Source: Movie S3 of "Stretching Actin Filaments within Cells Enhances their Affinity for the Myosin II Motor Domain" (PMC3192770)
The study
The authors express GFP-fused myosin II motor domains (S1, lacking the tail that forms filaments) in living Dictyostelium discoideum cells and ask whether the motor domain binds all actin filaments equally or prefers some. They compare moving, dividing and mechanically deformed cells.

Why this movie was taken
It follows the probe live in a wild-type cell during cytokinesis, flattened under a thin agarose sheet. The only marker is GFP-L596S S1 (green), a motor domain with a point mutation that raises its affinity for actin in the presence of ATP. Total actin is not labelled here, so brightness alone does not give probe relative to actin. Confocal fluorescence, one view; the black area and grey bar outside the image are not part of the specimen. Field width 33 µm; playback 42 times real speed; no clock is printed and the frame interval is not stated.

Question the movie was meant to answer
Where in the cell is the motor-domain probe found as the cell divides, and does its distribution change over time?

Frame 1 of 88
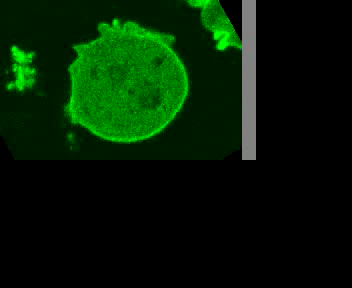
This Dictyostelium cell is rounded and has no furrow, so it is probably in mitosis or just before cleavage, though without a DNA or spindle marker the stage is a guess. In dividing Dictyostelium, actin is known to line the whole cortex and build protrusions at the poles, while full-length myosin II assembles through its tail into bipolar filaments that gather at the equator and help constrict it. GFP-L596S S1 has the motor but no tail, so it cannot join those filaments; where it concentrates should mainly reflect which actin filaments it binds. The mutation keeps it on actin more strongly in the presence of ATP, and the experiment asks whether that binding favours polar or equatorial filaments as the cell divides.

For now the probe lines nearly the entire cortex as a thin rim, with no equatorial band. It also fills the small lobes and spikes along one side of the cell, while the opposite margin stays smooth. Much of it remains diffuse in the cytoplasm, presumably unbound, and the dim patches are probably nuclear regions or vacuoles that exclude it. A neighbour at the edge carries intensely bright protrusions, suggesting enrichment in actin-rich projections, but cell thickness and total actin could contribute.

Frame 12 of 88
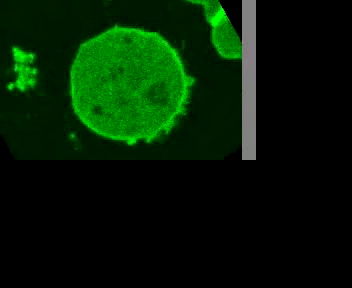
The cell is rounding up while its protrusive activity shifts around the cortex rather than settling at two poles. The lobes on the originally ruffled side shrink back and the corners on the adjoining side smooth out. Short spikes then appear one after another farther round, until they fringe the margin that began smooth. Actin assembly is probably dying down in one cortical sector and starting in the next, while cortical tension pulls the old lobes in.

The probe follows this turnover, filling new spikes as they form and remaining as a thin rim where lobes have gone, so its binding is quickly reversible or its actin is quickly replaced. It shows no equatorial band, and with no furrow the cell still appears to be before cleavage.

The neighbour's bright protrusions also dim as they spread and smooth. A new intense strip then appears where it seems to meet or overlap a second cell, so doubled thickness there may matter more than binding.

The darkest region stays in place. A fainter one drifts until it lies beside it, then becomes hard to see. The fainter one suits a mitotic nucleus, because Dictyostelium nuclear envelopes become permeable in mitosis (PMC8834467), whereas the dark one could be a vacuole. Smaller dark spots come and go, perhaps contractile vacuoles.

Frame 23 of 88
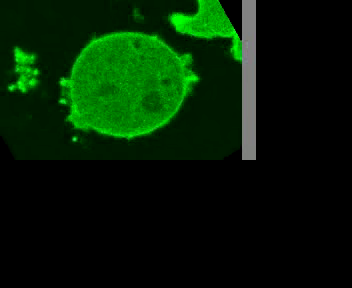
The cell is now organising into two opposed protrusive ends, probably the start of the elongation that precedes furrowing. The fringe left from the last interval shrinks first. A ruffle then arises on the nearly bare opposite margin and spreads into several spikes, while a cluster on the original side grows into two larger projections. Between them the flanks turn mostly smooth and draw closer together, so the round cell becomes slightly oval. Actin assembly is probably being confined to the future poles, while tension may be rising in the flanks.

Two faint dim regions now appear near the cell centre and move apart, to about 5–6 µm, along the line joining the protrusive ends. They are probably the segregating nuclei of anaphase, although nothing labels DNA or spindle. Their separation starts before the new ends are established, as expected if the spindle sets the axis. The darker region beside them does not move with either, so it is more likely a vacuole.

GFP-L596S S1 fills the projections at both ends, but the flanks, the likely future equator, keep only a thin rim. No furrow or equatorial band is visible.

A neighbour pushes out a broad protrusion with an intensely bright tip, consistent with probe enrichment at an advancing edge.

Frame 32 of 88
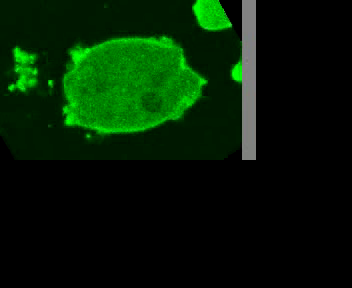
The cell is now elongating along the axis set by its two protrusive ends, chiefly at the end facing the neighbouring cells. There, separate spikes lengthen first; a lobe of cytoplasm then fills in behind them and merges with the body. The opposite end pushes out a ruffle but then draws back, so it gains little, and new projections arise at the shoulders of both poles. The smooth flanks move closer together but stay convex, so there is still no furrow. Polar actin assembly probably drives the ends outward while tension in the flanks, perhaps from endogenous myosin II, resists widening.

GFP-L596S S1 is strong in young spikes, but as the lobe fills, its interior falls to cytoplasmic level and the probe stays brighter at the edge. The flanks keep a continuous rim without an equatorial band. The neighbour behaves similarly: its advancing tip is intense, then dims before withdrawing, consistent with binding to newly assembled actin.

The two faint dim regions keep moving toward opposite ends and are now about 7–8 µm apart, which supports reading them as daughter nuclei. The darker region hardly moves, as a vacuole outside the spindle might.

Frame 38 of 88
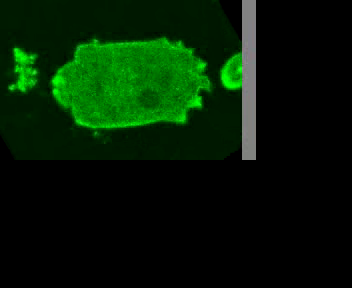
The cell keeps elongating, and its flanks flatten from convex to nearly straight and parallel as they draw closer, giving a barrel shape. A cleavage furrow has not clearly formed. Polar actin assembly probably pushes the ends out while tension along the sides, perhaps from endogenous myosin II, pulls them in; flow of cytoplasm toward the poles could add to the lengthening.

At the pole facing the neighbouring cells, GFP-L596S S1 first flares in a notch at one shoulder. That patch then sends out a thin spike and spreads into a lobe, whose interior dims while its edge stays bright; the pole ends as a row of separate teeth. At the opposite pole, small ruffles give way to one broad central lobe, brightest at its tip. The probe thus again marks fresh protrusions most strongly. The flanks keep a thin rim, steady at about one and a half times cytoplasmic brightness, and no equatorial band.

Small dark spots near the poles appear and vanish within a few frames, as contractile vacuoles might. The two faint dim regions have moved apart to about 9 µm, each now nearer its own pole, as separating nuclei would; the darker region stays put.

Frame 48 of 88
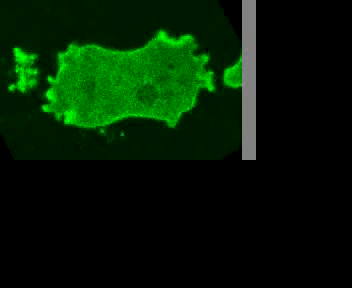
The cell has begun cleavage. Both flanks turn concave midway between the poles, one slightly ahead of the other, and the waist narrows by about a fifth as the cell lengthens a little. The furrow forms between the two faint dim regions, now about 10 µm apart and slowing, which fits late segregation of two nuclei. In dividing Dictyostelium, endogenous myosin II filaments gather at the equator and contract its actin; that probably happens here, with polar protrusion and traction helping to stretch the waist.

GFP-L596S S1 does not gather into a new band as the furrow forms. The furrow keeps the thin rim the flanks already had, about one and a half times as bright as cytoplasm, while the brightest polar ruffles reach about twice. Because actin is not labelled, this gap cannot tell whether the motor domain binds furrow filaments poorly or whether the poles simply hold more actin.

The probe keeps moving with polar activity. One shoulder flares, then dims as it rounds into smooth flank, while the pole's broad lobe gives way to several bright teeth.

A dark spot near one pole swells and vanishes every five frames or so, as a contractile vacuole would.

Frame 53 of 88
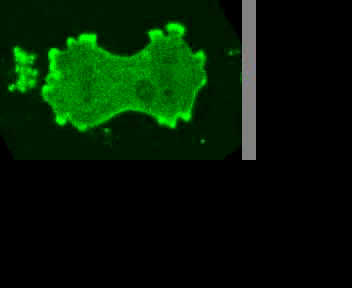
Cleavage is advancing: the waist narrows by roughly another sixth and both flanks become deeply concave. The cell no longer lengthens, and even shortens slightly as one pole's projections retract, so stretching along the division axis cannot easily explain this narrowing. Contraction by endogenous myosin II at the equator is the likelier main driver, perhaps with traction from protrusions now spreading sideways at the daughters' shoulders.

GFP-L596S S1 follows those protrusions. On one shoulder a broad bright ruffle splits into two lobes, while across the furrow a small bump grows into a blunt, intense lobe. Short bright projections now fringe much of both daughters, and the brightest exceed twice cytoplasmic level. The furrow rim stays continuous on both sides, at about one and a half times cytoplasm and a little brighter on one side, but it never broadens into a band. The strongest signal therefore remains polar during active ingression.

A dark spot near one pole swells and then shrinks, as a contractile vacuole would. The faint pair of dim regions stays about 10 µm apart, one in each daughter, as separated nuclei would, while the darker region remains next to the furrow.

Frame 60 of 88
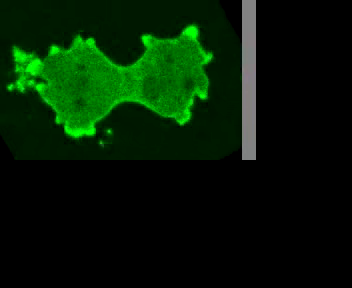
Constriction continues at a similar or slightly faster pace: the waist loses about a third of its width as the furrow sharpens between two broad daughters. The cell lengthens only slightly, so equatorial contraction by endogenous myosin II is still the likelier main driver, with polar traction probably helping.

GFP-L596S S1 is still brightest away from the cleavage site. In one daughter, paired shoulder lobes shrink before an intense patch flares on the outer shoulder and narrows into a blunt projection. In the other, a polar ruffle brightens and extends until it touches or overlaps a small, bright, spiky body that has lain still beside this pole and may be a cell fragment. One of this daughter's shoulder lobes splits into teeth, and a broad ruffle opens on the opposite shoulder. Turnover thus continues at both poles.

The furrow keeps its thin rim, now slightly brighter. Cytoplasm in the waist has also become about 30% brighter than in the daughters, but diffusely, so greater thickness could explain both. The darker region still sits close to the furrow, while the faint pair lies deeper in the two daughters. That contrast favours a vacuole for the former and nuclei for the latter.

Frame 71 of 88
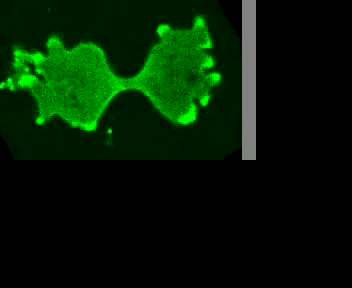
The cell passes from furrowing to a narrow cytoplasmic bridge about 1.5 µm wide: the waist loses about two-thirds of its width, fastest at first and more slowly as it thins. It lengthens only a little, so endogenous myosin II contraction probably still matters. Daughters pulling apart could help, and modelling of Dictyostelium division shows that cortical tension and surface curvature can finish ingression passively (PMC3343096). The bridge remains continuous, so the daughters have not separated.

GFP-L596S S1 stays strongest in polar projections. In the daughter away from the bright body, the furrow-side shoulder smooths before new ruffles form around its outer end, which becomes a row of short bright teeth. In the other daughter, one broad ruffle fades and partly returns, while a furrow-side shoulder flares, then rounds into a lobe with a thin rim.

The bridge and the necks leading into it are about one and a half times as bright as the daughters' cytoplasm, approaching but not matching the projections, which reach about twice or more. Converging rims or extra thickness could explain this, so it is weak evidence for equatorial recruitment. The darker region fades gradually from view beside the furrow, perhaps emptying or leaving the focal plane.

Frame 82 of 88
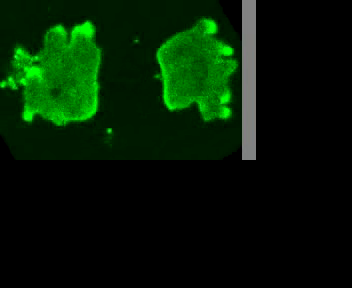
The daughters complete separation. Their bridge first thins from about 1.5 µm to about 0.4 µm and lengthens into a fine thread, then breaks between frames 78 and 79. The cone on the daughter beside the bright body flattens within that single frame, while a short stub on the other daughter shrinks over the next few. Such fast recoil suggests the thread was under tension; pulling apart by the daughters, together with tension draining the bridge, probably led to rupture. Their cleavage faces were already straightening, and after the break they draw back into nearly flat edges.

GFP-L596S S1 remains brightest at polar tips: in one daughter a tooth fills into a lobe with a dimmer interior, while the other raises two bright-tipped lobes on its shoulder. But the probe also brightens along the cleavage faces, first near the thread's bases, then as a smooth rim. Over this interval the rim rises from about 1.8 to 2.1 times cytoplasm in the far daughter and from 1.5 to 1.7 in the near one. These faces form few projections, so the probe may bind cortex under tension; cortical thickening could also explain it. In myosin-null cells of the same study it likewise brightens along strands being drawn out, so endogenous myosin II is not essential there.

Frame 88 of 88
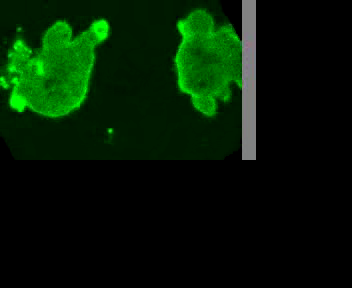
The separated daughters now move apart, and the far one crawls with its former cleavage face toward the rear. The gap widens by roughly 40%, with the far daughter's face retreating more than the near one's, in about a 3:2 ratio. The far face briefly peaks at a point, then rounds up. In crawling Dictyostelium, myosin II is enriched in the posterior cortex and drives retraction (PMC5071871), which probably happens here.

GFP-L596S S1 again marks fresh protrusions. In the far daughter, teeth fill into rounded lobes whose interiors dim, while a broad sheet spreads out of view at its front. In the near daughter, which rounds up, one bright-tipped lobe stretches from its shoulder toward the gap, so protrusion is no longer strictly polar. A patch also flares beside the bright body, where overlap makes ownership uncertain.

The cleavage faces now behave differently. The far daughter's retreating face keeps a rim about twice as bright as its cytoplasm. Its other smooth margins reach only about one and a half times, and its visible tips fade to nearly the brightness of that face. The near daughter's face falls back to the level of its side margin. The probe may therefore favour a rear that is being pulled in, but without total actin a denser cortex there would look the same.

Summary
A dividing Dictyostelium cell builds actin-rich protrusions at its poles while its equator narrows, probably through endogenous myosin II filaments acting with cortical tension and polar traction. GFP-L596S S1 lacks the tail, so it reports where a motor domain can bind actin. No clock is given, so times are frame numbers.

From frames 1 to 12 the cell was rounded, and protrusive activity shifted around its cortex. From about 13, two faint dim regions, probably nuclei, moved apart along the future division axis. By 23 to 32 the cell was organising two protrusive ends and elongating, and the flanks straightened by 38. Both flanks were concave by 48. The waist, roughly 9 µm wide then, was a bridge of about 1.5 µm by 71. The bridge thinned to a thread of about 0.4 µm and broke between 78 and 79. By 88 the daughters were moving apart, the far one with its cleavage face toward the rear.

Throughout, the probe flared in young projections and dimmed inside lobes as they filled, so its binding must turn over or its actin must be replaced.

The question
The probe is in the cytoplasm, in a thin rim along most cortex, and most brightly in protrusions. Its distribution does change: bright patches move around the cell early (1–12), concentrate at the two ends as it elongates (23–32), and remain there and at the daughters' shoulders through cleavage (48–71), where the brightest reach about twice cytoplasm or more. The furrow keeps a rim of about one and a half times cytoplasm but gains no broad bright band. The waist and bridge brighten as they narrow, though thickness or converging rims could explain this. Around abscission the cleavage faces brighten too. The far daughter's face stays about twice cytoplasm to 88, above its other smooth margins, while the near one's falls back.

The movie answers clearly where the brightest signal lies, but only partly where the probe is enriched. Without total actin, a modest furrow rim could still be rich in probe per filament. A later review says the study itself placed the motor domain at contractile rings and the rear cortex (PMC7246755); the late face signal fits that, but this movie alone cannot show it.

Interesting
First, the two faint dim regions separated from about 3.5 µm at frame 16 to 10 µm at 48 and then slowed, as nuclei in anaphase would. A darker region about 3 µm across stayed still from frame 1, ended beside the furrow and faded after 60, so it is more likely a vacuole. A histone-RFP marker with a vacuole dye would decide.

Second, bright teeth often filled into rounded lobes with dim interiors and thin rims (71–88). Actin may assemble first, with pressure-driven cytoplasm following. The sequence is clear, the mechanism a guess; imaging a red actin marker and a membrane marker together, with Arp2/3 inhibition, would test it.

Third, one daughter reached a small bright body at about 57 that had barely changed until then. It looks more like a cell fragment than the crawling cells on the other side. The daughter may be adhering to or engulfing it, though simple overlap is equally likely. Differently labelled cells and z-stacks would distinguish these.

